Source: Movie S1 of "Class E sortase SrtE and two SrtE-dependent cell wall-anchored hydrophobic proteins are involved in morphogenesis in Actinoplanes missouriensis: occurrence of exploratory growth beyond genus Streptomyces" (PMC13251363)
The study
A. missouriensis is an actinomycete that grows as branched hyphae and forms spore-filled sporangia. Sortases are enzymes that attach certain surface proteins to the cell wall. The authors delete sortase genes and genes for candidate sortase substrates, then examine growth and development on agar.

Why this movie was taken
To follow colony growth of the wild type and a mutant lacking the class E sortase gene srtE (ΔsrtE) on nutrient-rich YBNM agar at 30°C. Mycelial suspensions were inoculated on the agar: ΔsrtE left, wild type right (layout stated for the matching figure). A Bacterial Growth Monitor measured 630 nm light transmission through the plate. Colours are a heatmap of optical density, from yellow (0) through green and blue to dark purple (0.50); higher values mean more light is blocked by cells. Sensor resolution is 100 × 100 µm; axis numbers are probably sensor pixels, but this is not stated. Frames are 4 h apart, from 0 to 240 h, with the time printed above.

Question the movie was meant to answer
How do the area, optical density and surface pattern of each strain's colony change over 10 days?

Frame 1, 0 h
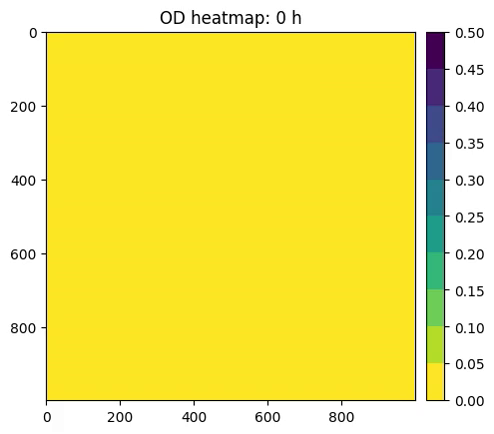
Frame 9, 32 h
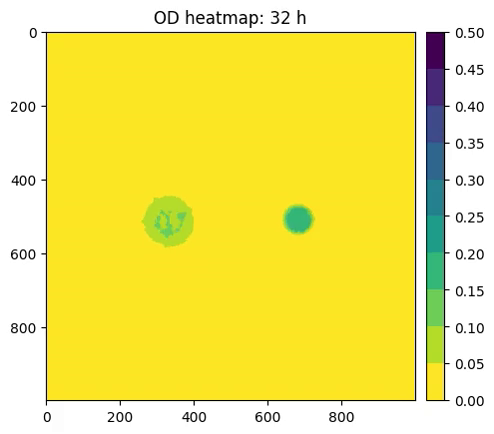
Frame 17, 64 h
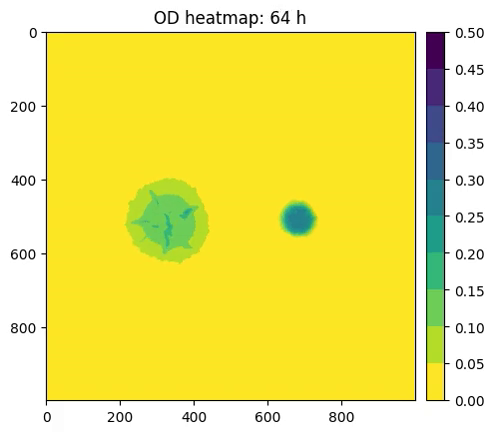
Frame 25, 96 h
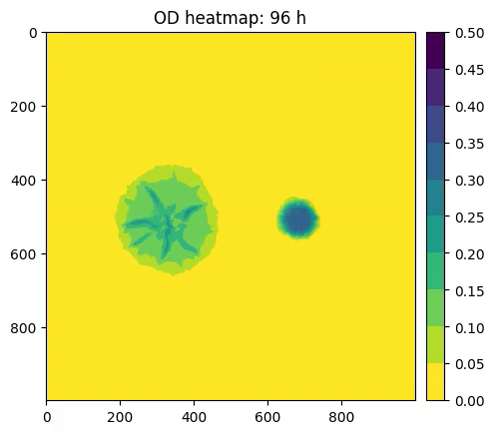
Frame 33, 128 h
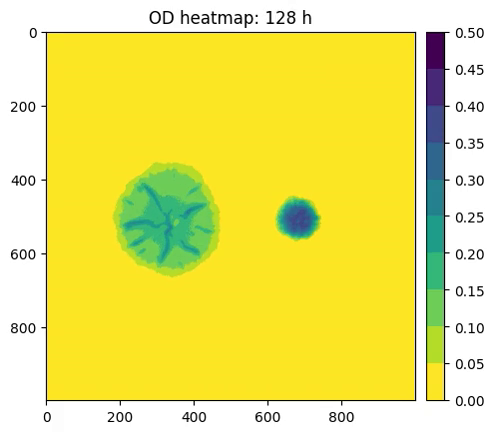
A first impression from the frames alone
Without SrtE, the mycelium spreads as a fast, thin sheet at nearly constant speed. Both inocula have similar footprints at 4 h. The ΔsrtE margin then advances several-fold faster than the wild type, at about 130 µm/h if one axis unit is 100 µm. Hyphal tips in Streptomyces are reported to extend far more slowly (sources in the notes), so tip growth alone may not account for this front. Passive sliding of hyphae, a wetter or more lubricated surface, or loss of an adhesive wall-anchored protein could. A filamentous, non-motile colony whose spreading is restrained by a sortase would be notable. Scale and replication are the weak points: there is one colony per strain.

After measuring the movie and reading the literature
Sortase loss makes colonies spread thin and fast
In this movie the one colony lacking the sortase SrtE spread about four and a half times faster than the one normal colony for four days, which is the source paper's own main result, while the sliding mechanism suggested for it remains untested.

What is missing comes first. Nothing here can tell sliding from growth at the margin: there are no labelled hyphae, no beads and no tip speeds, and there is one colony per strain. The cause of the speed is therefore untested in this movie.

The observation itself holds. The millimetre axes of Fig 5A confirm the first reader's scale. Both inocula cover the same area at 4 h. From 4 to 92 h the ΔsrtE margin advances at 126 µm/h and the wild type at 28, and the mutant is thinner. Denser contours of the mutant advance as fast, so a threshold effect is unlikely. "Nearly constant" is loose, as the speed rises to about 140 and falls to about 100 µm/h.

The window ends because the outer margins of both colonies slow more than five-fold at 93 h. This is not a complete arrest: the densest mutant contours break later, and one speeds up. A shared plate-wide cause is my inference. Replicated colonies in Fig 4A show no such break and convert to about 64 µm/h, half the movie's speed; the mutant in Fig S7 slows gradually and later. The 130 µm/h therefore describes one plate. Faster spread is replicated.

The biology is the paper's headline. The authors call it exploration, show long unbranched hyphae at the edge and easy detachment in water, and trace it to the SrtE-anchored proteins CwpA and CwpB. Complementation is partial and nearly absent through day 4, which counts against the link in this window, but three substrate-mutant strains also spread.

The sliding argument is weak. It compares the front with Streptomyces tip growth, 7.8 µm/h as cited by Jones and colleagues, but the compact wild type also exceeds that. Three of three interior marks move less than uniform dilation predicts, yet one hole moves faster after 52 h, the fold's outer tip outpaces dilation, and a registration gave the opposite answer though confounded. Uniform sliding is disfavoured, not excluded, and sliding of an outer ring is open.

Sortase loss causing hyper-spreading is known in Staphylococcus aureus, and possible sliding in Streptomyces exploration is already proposed. Verdict: real, and already in the source paper. Only the measured margin speeds and a shared slowing on one plate are additional.

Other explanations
1. Uniform sliding of the whole sheet (about 15%). For: easy detachment; fold outer tip and the late hole movement; my first registration gave interior scales of 1.08-1.22, at or above the margin's, though expanding OD contours and lengthening folds confound it. Against: 3 of 3 interior marks lag overall.

2. Sliding limited to an outer ring (about 30%, including mixed growth and sliding). Not tested: no landmarks there.

3. Front faster than tip extension, so not growth alone. Jones 2017 argues this for Streptomyces (front about 1.5 µm/min, tip 0.13 µm/min = 7.8 µm/h). It does not single out the mutant: the wild type here, at 28 µm/h, also exceeds 7.8, and the tip rate is from another genus. A growing zone many cells deep can outrun one tip (inference).

4. Unequal inoculum or threshold artefact (under 3%). Footprints match at 4 h, denser contours advance too, and the effect is replicated in Fig 4A.

5. A plate effect, such as wetter agar, explains why the movie is about twice as fast as Fig 4A (about 40%; untested).

6. For the 93-h slowing: display or monitor change. The background classes do not change at frames 25-27, which speaks against a display change but does not exclude a change in the monitor's conditions. Drying, nutrients or a volatile are equally untested.

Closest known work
Nearest: PMC13251363 (opened; source paper). Same strain, movie and conclusion; it gives no margin speed or sliding test that I found.

PMC5207766 (Jones 2017, opened by passages): S. venezuelae explorer front about 1.5 µm/min (90 µm/h), an order of magnitude above tip extension. Same speed range and argument; other genus, no sortase.

PMC11005364 (opened by passages): exploration on MYMG agar, enhanced growth "coupled with possible surfactant-mediated sliding". Same mechanical idea, in Streptomyces.

PMC3436756 (opened by passages): S. aureus srtA mutants hyper-spread through loss of sortase-anchored surface proteins. Same logic; a coccus, class A sortase, soft agar.

PMC12568390 (abstract only): M. smegmatis sliding with reduced surface adhesion.

Left as new: only the margin speeds and the shared 93-h slowing, on one plate.

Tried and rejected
Interior radial-scale registration went against my reading, giving 1.08-1.22 in the fast phase. I set it aside as confounded by expanding contours and lengthening folds, although its synthetic control recovered the imposed scale. My first report quoted the right hole only to 52 h; its 56 and 60 h positions (1.66 and 1.97 mm) are less favourable and are now included. A splice as the cause of the slowing: the frame-difference spike is at frame 26 (100 h), after the slowing, and background classes are unchanged at frames 25-27. Areas from Figs 4A and S7 were read by eye.

